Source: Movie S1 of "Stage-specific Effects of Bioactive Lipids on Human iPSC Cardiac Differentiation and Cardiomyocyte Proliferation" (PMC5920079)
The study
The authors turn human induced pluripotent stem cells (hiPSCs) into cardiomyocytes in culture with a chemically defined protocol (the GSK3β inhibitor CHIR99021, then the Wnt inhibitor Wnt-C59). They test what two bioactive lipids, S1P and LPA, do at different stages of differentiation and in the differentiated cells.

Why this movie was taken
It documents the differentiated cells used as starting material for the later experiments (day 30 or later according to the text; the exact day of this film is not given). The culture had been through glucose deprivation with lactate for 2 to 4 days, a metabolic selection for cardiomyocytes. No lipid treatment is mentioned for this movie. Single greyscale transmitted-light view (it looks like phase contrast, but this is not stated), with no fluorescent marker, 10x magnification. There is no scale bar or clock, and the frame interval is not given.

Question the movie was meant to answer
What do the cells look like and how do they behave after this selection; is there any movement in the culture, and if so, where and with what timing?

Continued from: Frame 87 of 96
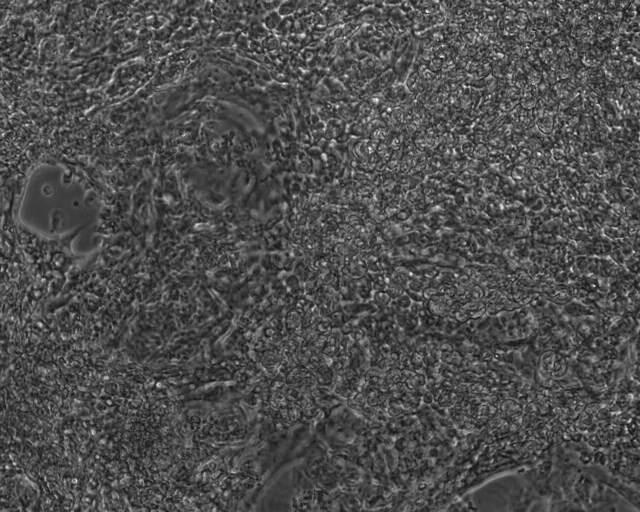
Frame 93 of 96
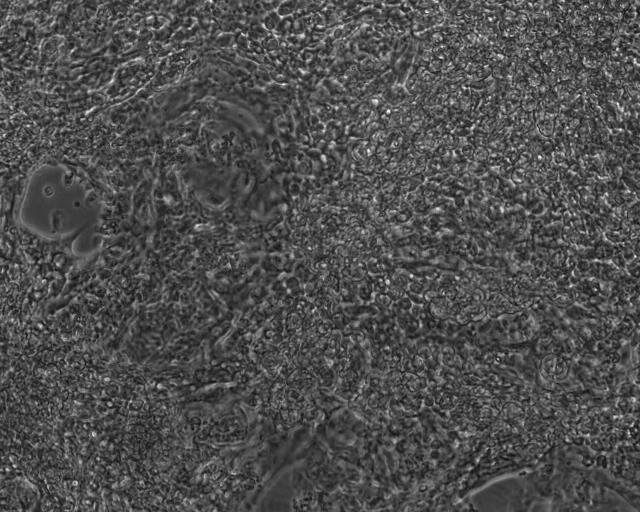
The cardiomyocyte layer is close to rest, but its parts arrive at different times. The packed cells far above the spindle-shaped strand hardly move. The scalloped patch and the rim of the large lower gap are still returning, each by a quarter of a small cell's width, and slow toward the end. The upper gap already has its resting shape, and no sudden step occurs.

The packed cells are slowly regaining area, as relaxing cardiomyocytes would. This is the same stage as around frames 27 and 60, so each beat includes a gradual stretch, a fast local shortening that passes down the sheet and a long re-lengthening. Uniform stage drift cannot explain movement at the lower gap while the upper cells stay still. At the spacing of about 33 frames, the cells farthest from the strand should begin their next outward movement within the next few frames.

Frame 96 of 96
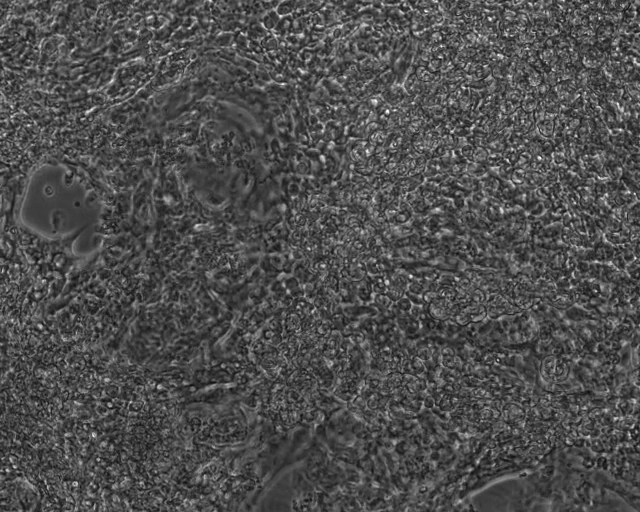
The cardiomyocyte layer ends the film at its turning point. The scalloped patch and the large lower gap's rim finish returning, while the cells farthest above the spindle-shaped strand begin to edge outward by a very small amount, the start of what would be another stretch. Every part of the sheet lies within a very small fraction of a cell's width of its position at frames 30 and 63. The patch and strand keep the same sharpness.

The film thus shows three nearly identical movements, with the farthest cells turning around frames 12, 45 and 78, about 33 frames apart. Spontaneous beating of mechanically joined cardiomyocytes explains this best: the sheet is slowly stretched, its visible cells then shorten quickly from the upper part downward, and it re-lengthens to the same shape. Which cells generate the initial pull, the pacemaker site, the rate in beats per minute and the purity remain open without a wider view, a frame interval, a calcium signal or a marker.

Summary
The culture behaves as one mechanically joined layer that beats three times, almost identically. The simplest explanation is spontaneous cardiomyocyte beating: action potentials spread through gap junctions, calcium drives sarcomere shortening, and adherens junctions, desmosomes and matrix pass the force on, including to cells that may not contract. None of these molecular steps is visible here.

In each cycle the packed cells far above the spindle-shaped strand are drawn away from it with increasing speed, reaching about one small cell's width at frames 12, 45 and 78. They then return fast and settle slowly. The strand turns about two frames later, the scalloped patch three to four and the large lower gap's rim about six. The visible packed cells gain area slowly during the outward movement and lose about 5% of it quickly during the return, about three times faster. I therefore favour the fast return as contraction of the cells in view, after a stretch by cells contracting beyond the upper border. Rapid recoil after those cells relax is the alternative. Positions at frames 30, 63 and 96 agree closely, so the deformation is elastic. No migration, division or detachment was evident.

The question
The movie answers most of it. After selection the cells form a dense, probably multilayered sheet with persistent gaps and a few bright, rounded bodies (frame 1). Movement is present across the whole field, coordinated and regular, repeating every 32.8 frames in both intervals. It is largest in the packed cells far above the strand, intermediate at the upper gap, strand and patch, and smaller but clear at the large lower gap, about a third to half of a cell's width. The fast phases run around frames 13–18, 46–51 and 79–84, and the sheet is nearest to rest around frames 30, 63 and 96, without ever being still everywhere. The beat rate in time, the initiation site and cardiomyocyte purity cannot be determined from these images.

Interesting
The turn passes down the sheet in about six frames, nearly a fifth of the cycle. This could be slow electrical activation or viscoelastic load transfer. Other hiPSC-cardiomyocyte sheets conducted at about 0.2 m/s when paced (PMC7511828), which at usual beat rates would cross so small a field in far less than that. I am sure of the lag and think a mechanical cause likelier. Fast voltage or calcium imaging with motion tracking, with and without a gap-junction blocker, would separate them.

The visible cells lengthen before they shorten. They may be pre-stretched by stronger or earlier-activated cells outside the view; in a model of coupled hiPSC-cardiomyocytes, weaker cells are stretched by shortening neighbours (PMC9299844). The strain pattern is clear, its cause a guess. A wider field with calcium imaging and strain mapping would show where shortening starts.

The movement is uneven, with the lower gap's margin moving least and last. It may be better anchored or bordered by non-contractile cells that survived selection. The gradient is convincing; its cause is a guess. Traction force microscopy, followed by troponin T, vimentin and vinculin staining, would test this.

